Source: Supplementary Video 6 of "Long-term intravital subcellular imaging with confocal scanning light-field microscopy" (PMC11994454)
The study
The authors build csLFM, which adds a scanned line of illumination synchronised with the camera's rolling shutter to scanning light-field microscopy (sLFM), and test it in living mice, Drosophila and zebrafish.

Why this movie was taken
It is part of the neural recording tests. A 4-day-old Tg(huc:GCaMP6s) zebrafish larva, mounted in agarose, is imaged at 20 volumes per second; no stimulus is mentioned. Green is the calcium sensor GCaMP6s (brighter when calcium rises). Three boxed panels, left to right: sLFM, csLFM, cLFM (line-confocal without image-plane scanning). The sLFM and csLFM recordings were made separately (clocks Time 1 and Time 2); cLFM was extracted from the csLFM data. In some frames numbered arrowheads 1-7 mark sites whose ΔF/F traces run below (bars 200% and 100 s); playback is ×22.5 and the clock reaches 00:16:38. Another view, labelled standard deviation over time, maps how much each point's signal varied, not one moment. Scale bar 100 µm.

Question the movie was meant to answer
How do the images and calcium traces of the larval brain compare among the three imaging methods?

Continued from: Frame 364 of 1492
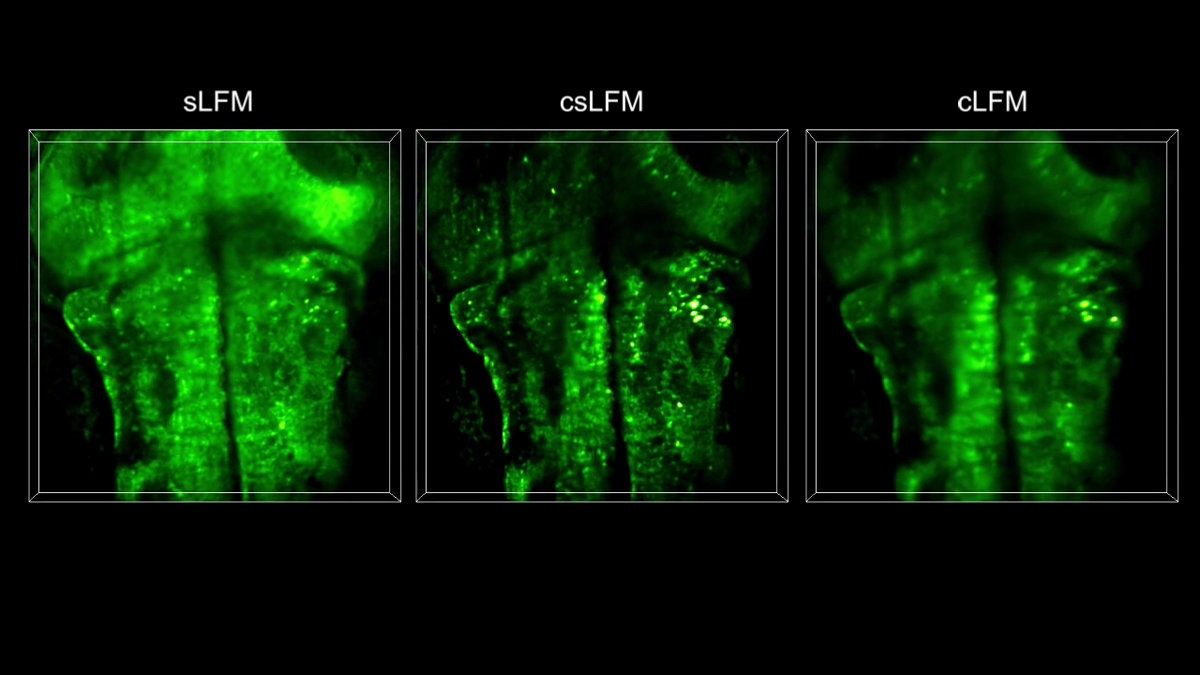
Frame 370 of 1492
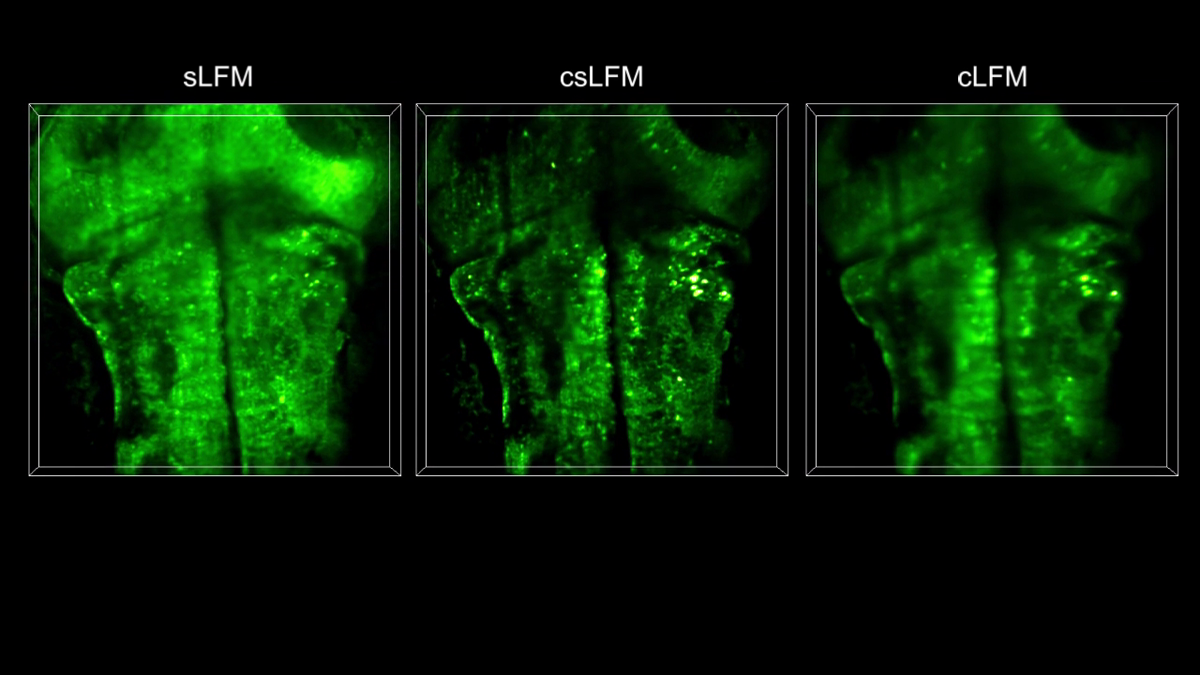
The neurons show no change in calcium. The whole volume slides forward as a unit, and the lateral cluster, midline columns, sLFM midbrain glow and a single bright spot far back in the hindbrain in sLFM all keep their places and brightness. No clock shows whether recording time is running.

The steady view does show structure in the column beside the midline, opposite the cluster. In cLFM, its posterior part looks crossed by transverse bands, which csLFM partly breaks into small spots. These are probably closely packed somata blurred together, though axons crossing the hindbrain, or texture left by image reconstruction, could look similar. A trace drawn from one cLFM band could therefore average several neurons and dilute a transient in any one of them.

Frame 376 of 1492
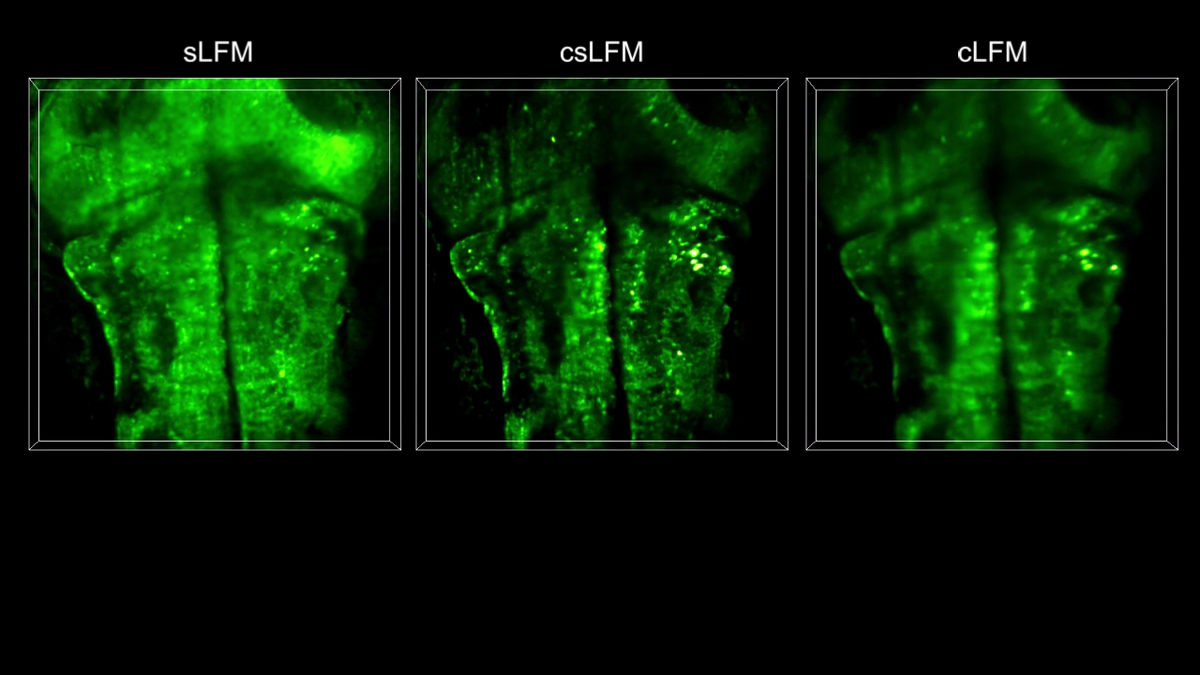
The neurons show no calcium change here; the whole brain is only repositioned. Cells in the lateral cluster, the midline columns, the sLFM midbrain patch and the bright posterior spot in sLFM hold their places and brightness to within about one per cent on average.

This stillness probably means that one recorded moment is being held. At ×22.5 and an ordinary video rate, these few frames would cover several seconds of recording. That is long enough for GCaMP6s transients, which rise within a fraction of a second and decay over a second or more, to appear or fade somewhere in a spontaneously active brain. None visibly does, even among the lateral cells that varied strongly in the summary map. Without a clock, a truly quiet stretch cannot be excluded, so this interval says nothing about firing rate or synchrony.

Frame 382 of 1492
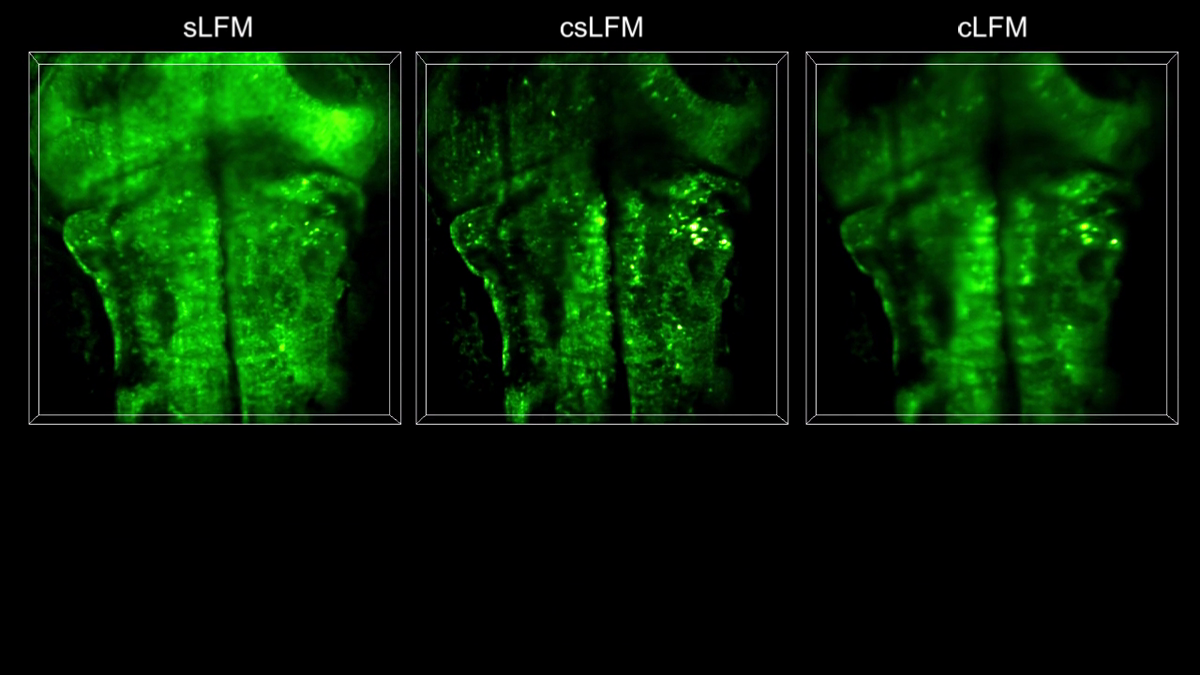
The neurons show no convincing calcium change. The brain is only repositioned, and the lateral cluster, the midline columns and the sLFM midbrain patch keep their brightness, which further supports a single held moment rather than running activity.

The posterior hindbrain in sLFM does bear on the transverse bands I described in cLFM. Fine crosswise streaks appear there too, on both sides of the midline, and some run from the midline toward the bright posterior spot. Because sLFM was recorded separately and samples the image more finely, the bands are less likely to be only a cLFM blur or artefact. They probably reflect real tissue order, such as commissural axons crossing between the two halves or somata packed in rows, although reconstruction texture common to the methods is still possible. The bright spot could be a strongly expressing neuron with nearby processes, but a still view cannot show whether its calcium is raised.

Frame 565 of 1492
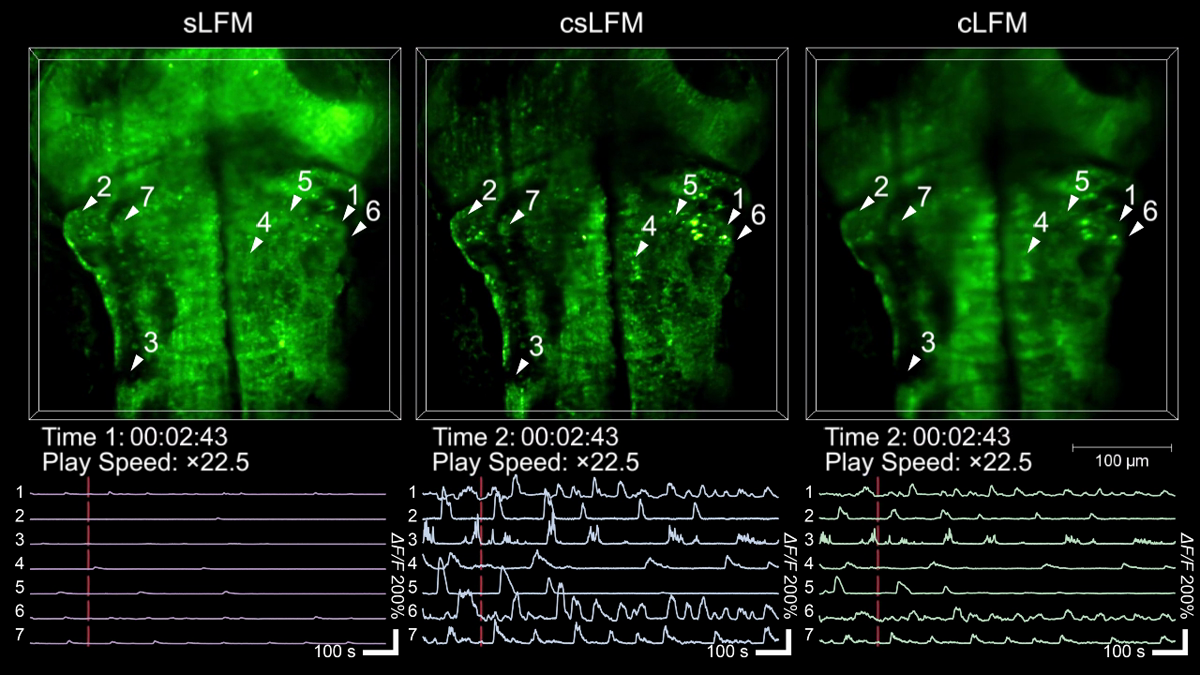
The hindbrain network is now visibly active, and different groups of neurons take turns raising their calcium. As the clock starts, many csLFM cells, including part of the lateral cluster, fall from bright toward baseline within about ten seconds while the brain's rim hardly changes. The neurons may have been driven by the onset of visible excitation light, but that is a guess.

The lateral cluster then proves to hold at least two intermingled groups. Cells around site 5 and others scattered through the cluster fire together for about 20 s from roughly 0:40. Near 1:20 some eight posterior neurons, beside the midline on the opposite side, light up together. Cells around sites 1 and 6 rise near 1:40 and stay high until about 2:30. The cluster's two bright spells therefore involve different neurons, probably with separate shared inputs, so this is not one population swapping with the other side.

Transients lasting tens of seconds outlast GCaMP6s decay, implying sustained or repeated firing, whereas site 3 shows brief bursts. cLFM keeps the same order at roughly half the size. sLFM is nearly flat, probably largely from background, though its recording is separate.

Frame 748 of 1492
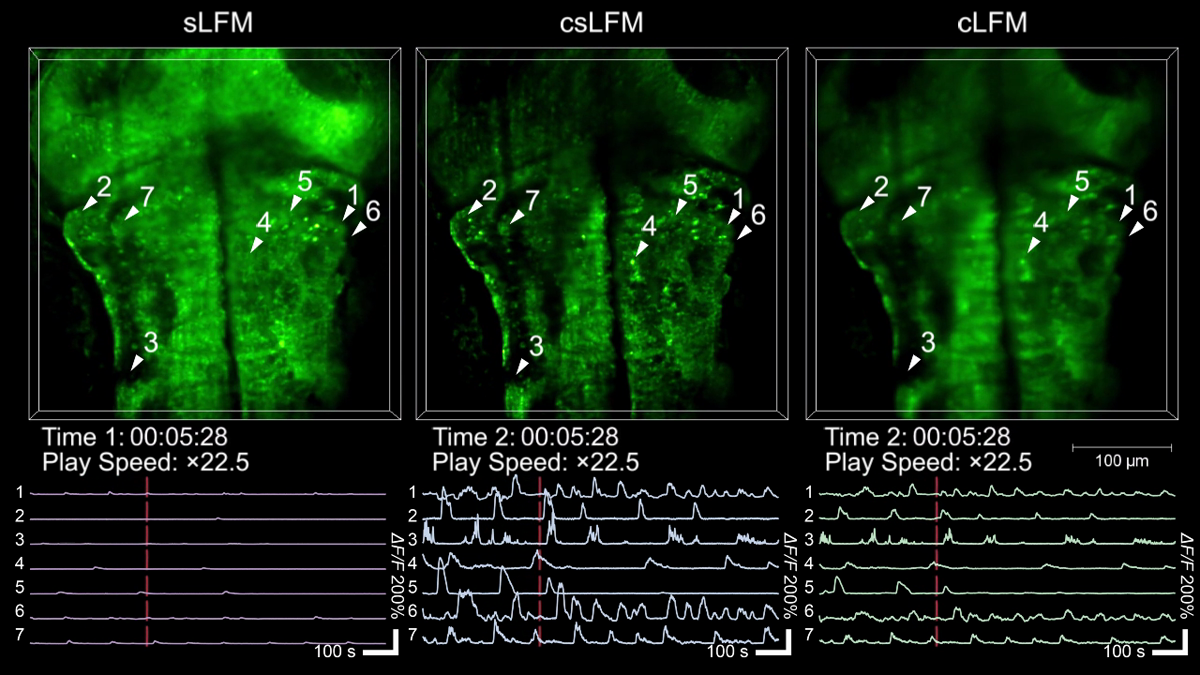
The hindbrain keeps handing activity between groups, here mostly along one side. In csLFM, neurons further back, largely on the cluster's side, brighten from about 2:55 and fade over a minute or more. The lateral group around site 5 then fires again near 3:40, lighting the same scattered cells as near 0:45, and dims as its intermingled neighbours around sites 1 and 6 fire from about 4:05 to 4:30. Two groups in one patch of tissue, each reassembling with much the same members, probably have separate shared drive. Another set in the posterior column on this side fires near 3:20 and 4:50, and a cell beside site 4 peaks near 5:20.

Sites 2 and 5, on opposite sides, are again active close together: site 2 peaks near 3:30 and site 5 about 13 s later. In their first transients site 5 led by several seconds, so neither reliably drives the other. Shared input, perhaps from a bilateral premotor circuit, could explain this, but two near-coincidences do not prove coupling.

cLFM follows the same order with smaller transients, and brightening beside site 4 remains visible there. The separate sLFM recording stays nearly flat.

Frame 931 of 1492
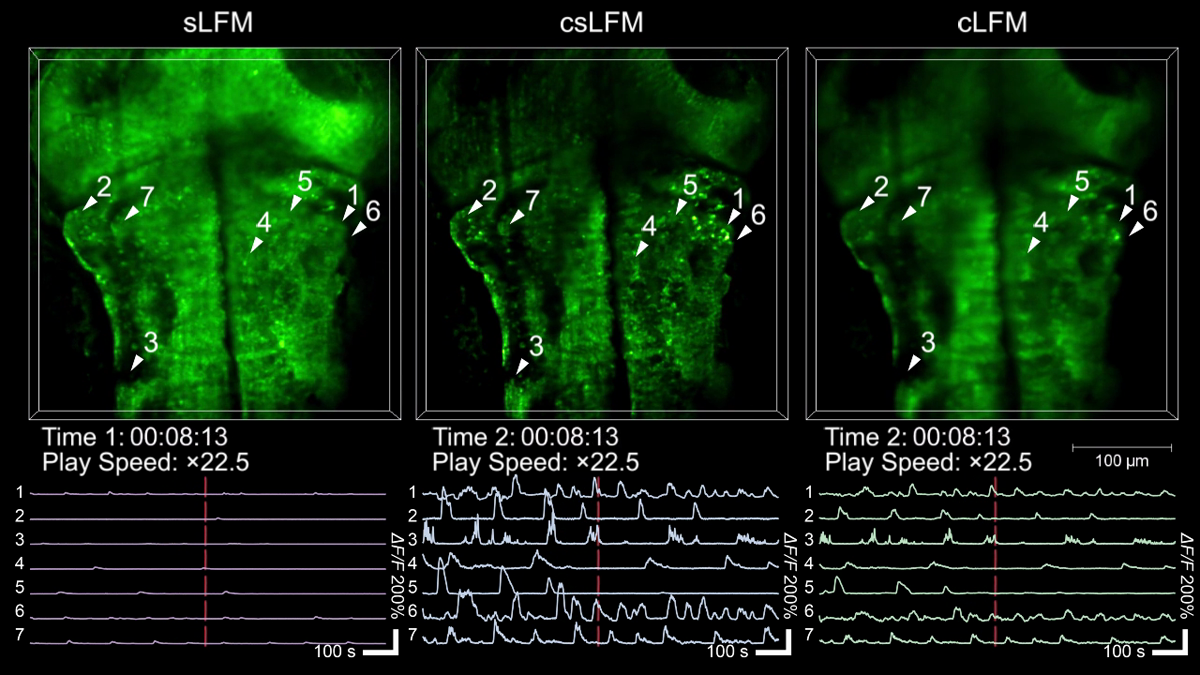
The two groups within the lateral cluster now diverge. In csLFM the site 5 group fires near 5:50, more weakly than before, and then almost drops out, with only a faint rise in a few members near 8:10. The group around sites 1 and 6 instead fires in repeated synchronous episodes near 6:22, 7:05 and 8:05, each about 20 s long. Recurrent excitation ended by inhibition or adaptation could produce such pulses, and the fall in one group while its neighbours speed up argues against a change in the whole tissue. Cells of the posterior column on the same side fire together near 6:43, just as the cluster dims.

Sites 2 and 5 rise within roughly ten seconds of each other near 5:50, but site 2 fires again near 7:30 while site 5 stays quiet, so any shared drive is not obligatory. Site 3 bursts within about half a minute of both site 2 peaks, perhaps reflecting related input on that side.

Across the midline, a cell beside site 7 peaks near 7:12 as the cluster fires, so the sides are not strictly alternating. cLFM shows the strong cluster episodes in fewer, blurrier spots.

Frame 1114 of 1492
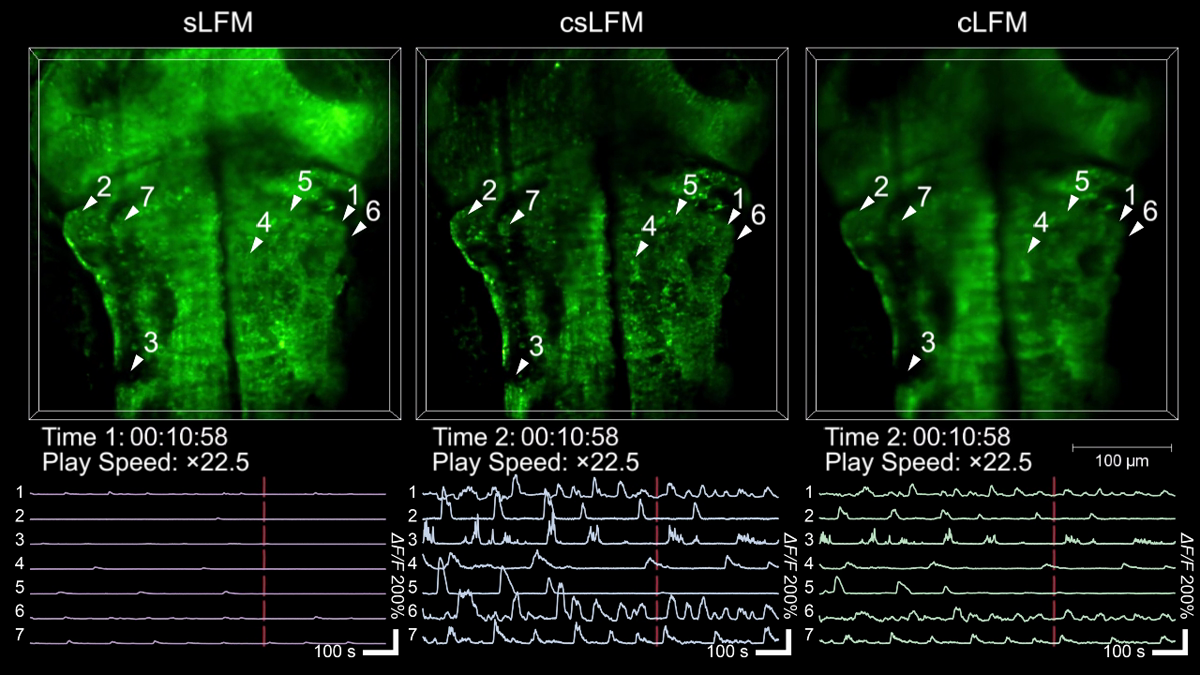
The lateral group around sites 1 and 6 keeps firing in synchronous episodes that now grow weaker. In csLFM its cells fade after 8:13, fire again from about 9:05 to 9:25 almost as strongly, return at roughly half size near 10:15 and are quiet at 10:58. Site 6's trace shows the same series, so the group's drive or recruitment probably falls from one episode to the next; inhibition, adaptation or some bleaching of the sensor could contribute. Between its episodes, the posterior column on the same side fires near 8:32, and the cell beside site 7 fires near 8:50 and 10:05.

Elsewhere, site 2 fires near 10:12 and site 4 rises about 25 s later, while site 5 stays silent. Site 3 also stays quiet after its burst near 8:13, despite site 2's transient, which weakens the shared input I suggested for those two.

In the separate sLFM recording, cells in the same cluster brighten together near 9:05, yet the traces of sites 1, 5 and 6 show only tiny bumps. This supports background inflating the baseline, rather than a silent brain, as a main reason for sLFM's flat traces.

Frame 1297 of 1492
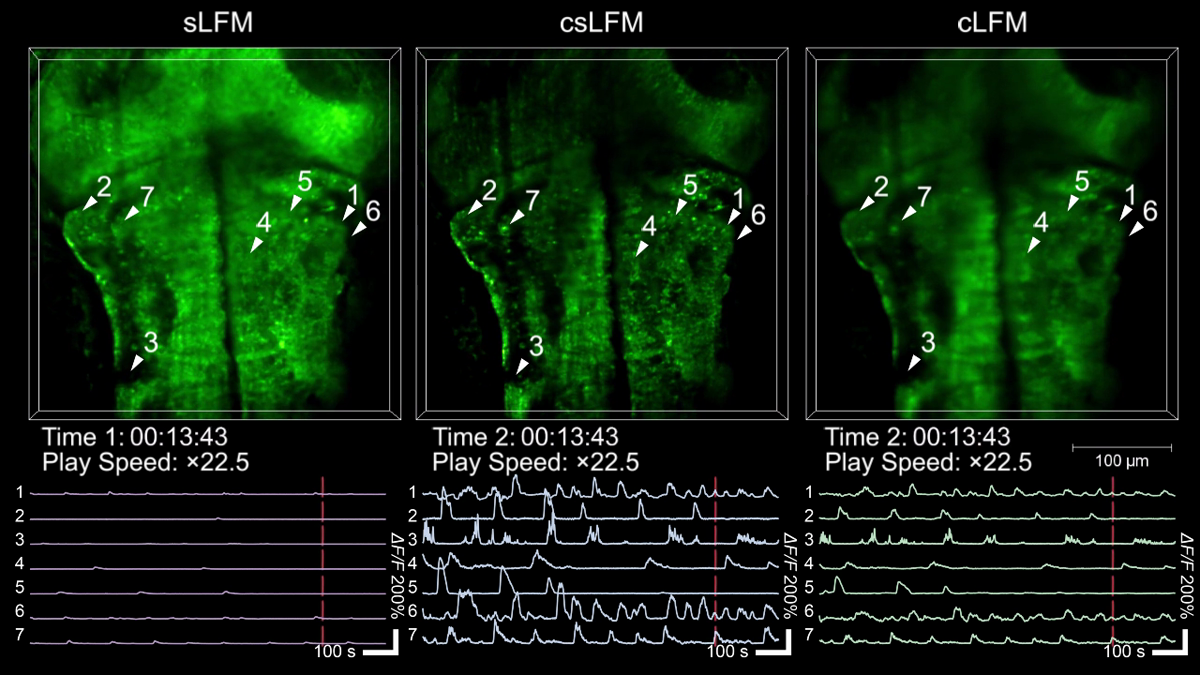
The lateral group around sites 1 and 6 is recruited again, so its quiet spell at 10:58 was a pause rather than lasting loss of drive. In csLFM the posterior column on its side fires near 11:15, the cell beside site 7 across the midline near 11:21, and the lateral group near 11:35, 12:24 and 13:07. Site 2 and a few neighbours fire between the last two, near 12:45, and site 7 returns near 13:45 as the lateral group gives a small rise.

Glimpses far apart could make this look like left-right alternation, but followed continuously the sides overlap as well as take turns, and the lateral group often fires twice without any marked activity opposite. In other larvae, an anterior hindbrain population is strongly antiphasic, possibly through mutual inhibition (PMC4841782); these cells do not show that pattern clearly.

Site 2's transient comes roughly 155 s after its last. Site 3's main burst begins about a minute before it and a small one coincides with it, so their link stays doubtful. Site 5 is silent although its neighbours fire. cLFM keeps the site 7 rises in smaller form, while the separate sLFM traces stay almost flat.

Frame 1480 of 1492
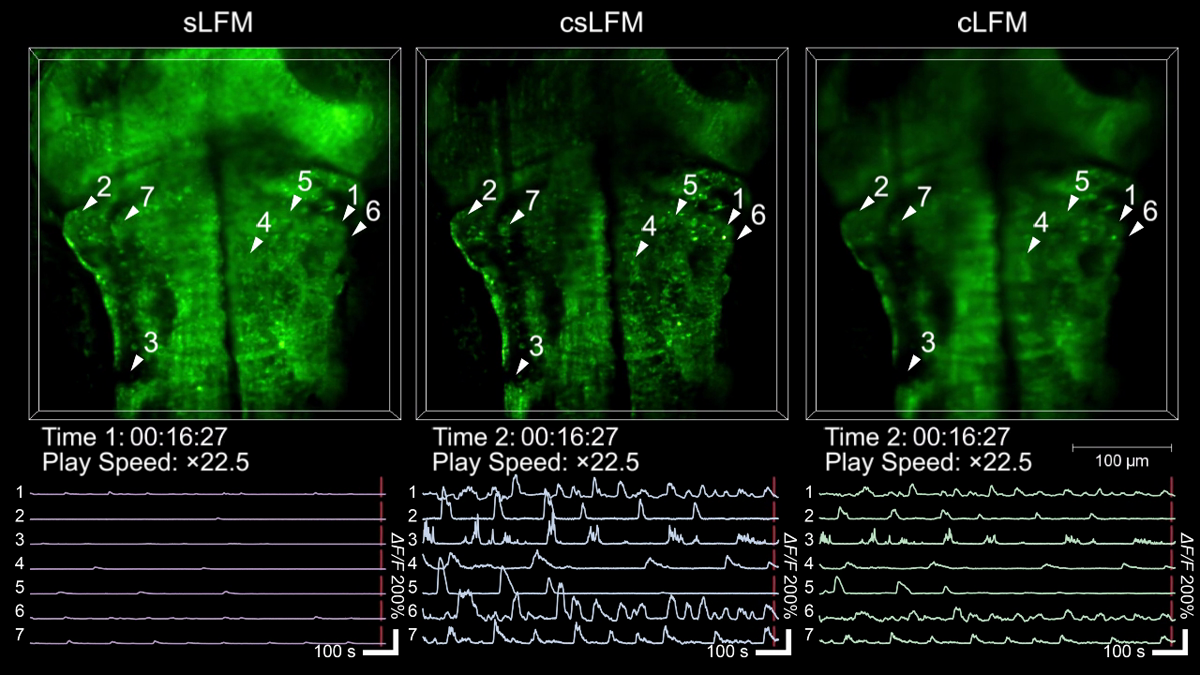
The hindbrain is still switching between groups of neurons as the recording nears its end. In csLFM the lateral group around sites 1 and 6 gives small synchronous rises near 14:10, 14:50 and 15:25, then a longer one beginning near 15:57, when the cell beside site 7 across the midline also fires. That shared onset again argues against the sides excluding each other. By 16:27 the lateral cells are fading, with one posterior cell on the same side bright. The latest episode reaches only about half the brightness of the one at 6:22. Some bleaching probably contributes, because midline tissue has also dimmed, but fewer spikes per episode is the other possibility.

A single cell at the midbrain's lateral edge, just ahead of site 2, flashes for about 13 s from 15:22 while site 2 stays flat.

Site 4 peaks near 14:15 and decays slowly, while site 3 makes another group of brief bursts from about 14:45, without a clear site 2 transient. That argues against the shared drive I first proposed for sites 2 and 3. Site 5 stays silent beside active cells, so recruitment within the cluster is selective. cLFM keeps smaller versions of the larger transients, and the separate sLFM traces remain nearly flat.

